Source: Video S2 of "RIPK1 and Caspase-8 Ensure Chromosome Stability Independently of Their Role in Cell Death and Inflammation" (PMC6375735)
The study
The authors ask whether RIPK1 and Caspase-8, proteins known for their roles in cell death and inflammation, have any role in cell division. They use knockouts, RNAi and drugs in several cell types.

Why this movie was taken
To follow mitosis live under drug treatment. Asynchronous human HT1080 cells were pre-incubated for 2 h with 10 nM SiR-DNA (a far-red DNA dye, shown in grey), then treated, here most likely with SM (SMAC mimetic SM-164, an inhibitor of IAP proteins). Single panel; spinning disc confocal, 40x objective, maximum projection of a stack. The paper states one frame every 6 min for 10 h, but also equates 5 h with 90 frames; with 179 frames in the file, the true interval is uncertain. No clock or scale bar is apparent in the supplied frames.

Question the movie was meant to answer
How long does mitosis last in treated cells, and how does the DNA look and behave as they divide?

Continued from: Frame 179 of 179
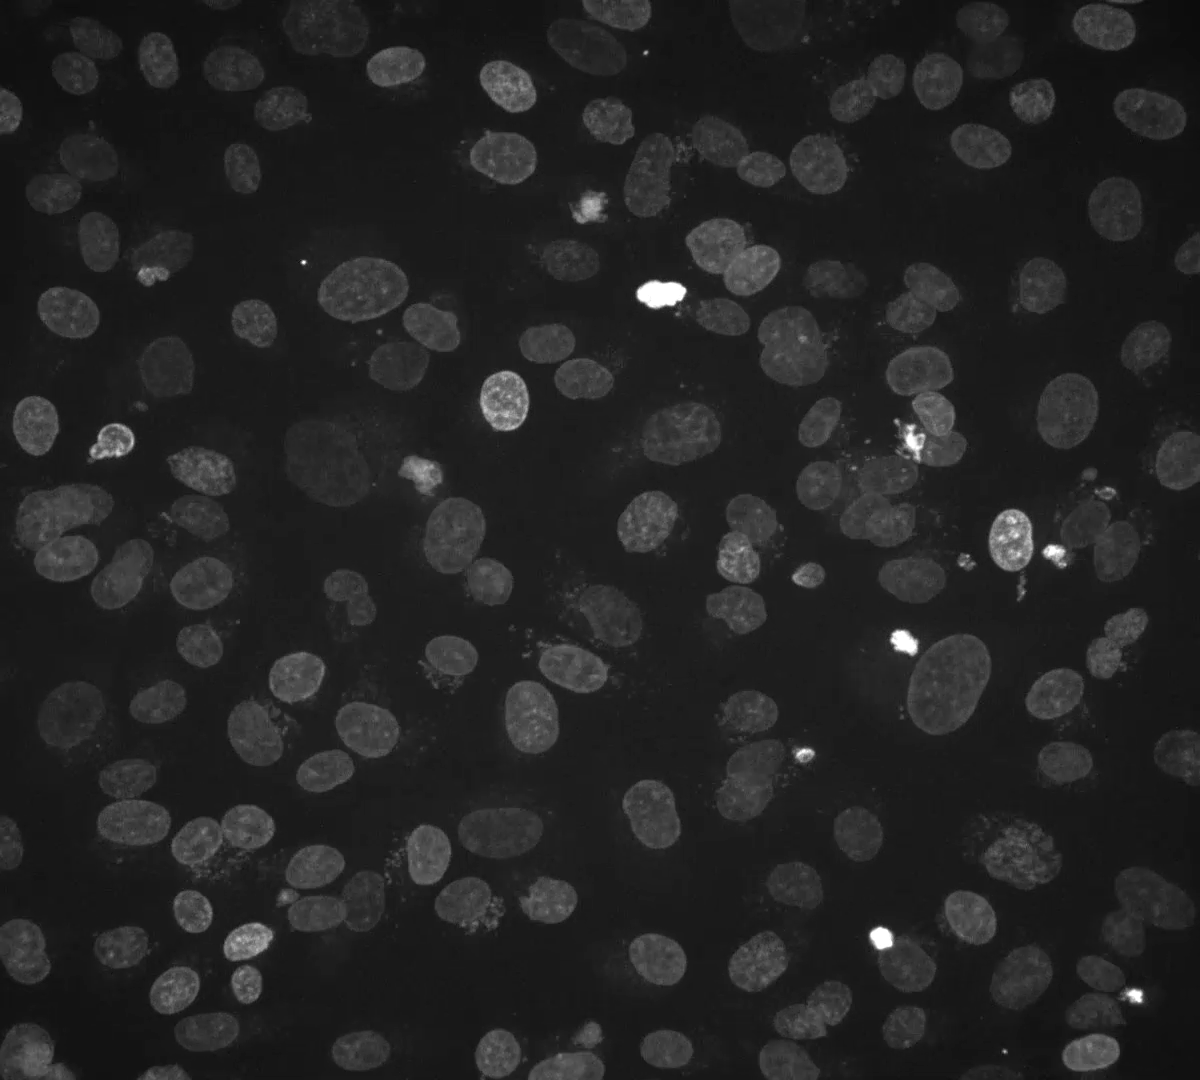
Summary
HT1080 cells enter mitosis by condensing chromatin and dissolving the nuclear envelope. The spindle checkpoint then withholds anaphase until kinetochores attach, although only SiR-DNA is visible here and spindles are inferred. SMAC mimetics are known to deplete cIAP1/2, favouring RIPK1–FADD–Caspase-8 assembly, but no frame shows that complex.

Over 178 intervals (about 10–18 h), most nuclei stayed intact in interphase without mass death. Entry remained brisk: rim-concentrated chromatin collapsed into a ragged mass within a few frames (148–150, 158–159). In 18 divisions I could follow, chromatin took 4–11 frames (13–66 min) from condensation to separation. Several were faulty: DNA lagged between the sets at 22 and 29, strands joined them at 73 and 89, and a bridge formed at the anaphase of 126 and lasted to about 139.

Other cells did not divide. Plates or clusters condensed at about 57, 91, 109, 137 and 159 collapsed, often through a wedge, into single masses that kept about 0.9–1.2 times their earlier DNA signal; true daughters took about 0.6–0.75 each. The cell condensed at 96 became many-lumped. Cells condensed at 150 and 155 remained undivided at 179. Failed segregation or slippage is my favoured reading; death and lost tracks remain possible.

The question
The movie answers this partly. Cells that divide do so within roughly 13–66 min. Others stay condensed from about half an hour to nearly three hours without anaphase. DNA behaviour ranges from clean separation (82–88), through lagging chromatin and bridges (22, 29, 73, 89, 126–139), to undivided plates that become one nucleus (57–88, 91–109, 137–160).

Nearly all the resolved divisions came before frame 92, but this was no full count. In the companion films that file order makes S1 (DMSO) and S3 (SM plus RIPK1 inhibitor), a sample of divisions took about 6–12 and 6–8 frames. Bridges appear there too (S1 frames 77–98, S3 frames 46–48 and 63), as do probable undivided exits and lobed nuclei. These films therefore do not by themselves assign the defects to SM or RIPK1; matched counts are needed. SiR-DNA with imaging light causes chromosome entanglement and anaphase bridges at nanomolar doses in other human cells (PMC10509460). The uncertain interval prevents exact durations.

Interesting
1. The nucleus condensed at 96 became a cluster of small lumps by frame 138 and could be followed in that state to 179. Chromosomes may have been enclosed separately after slippage, causing micronucleation. Confidence is moderate for multiple lobes and low for cause, since lobed nuclei also form in both companion films. Live lamin B1 and centromere markers, followed by cGAS staining, would test envelope formation and rupture.

2. Granular nuclei in the lower culture stayed intact for tens of frames (from about 76 and 118 onward). They could be held in late G2 or an early-prophase-like state, or simply have unusual chromatin. SiR-DNA is reported to induce DNA damage responses and G2 arrest below 1 µM (PMC5962532). Confidence is low for arrest. FUCCI, cyclin B1, phospho-H3 and γH2AX, with and without SiR-DNA, would distinguish these.

3. Fine perinuclear specks are conspicuous around many nuclei at 145 and 179 but sparse at frame 1, and they also appear in both companion films, so SM alone does not explain them. They could be dye in lysosomes, mitochondrial DNA or cytoplasmic chromatin. LysoTracker, TFAM and anti-DNA staining would test this.

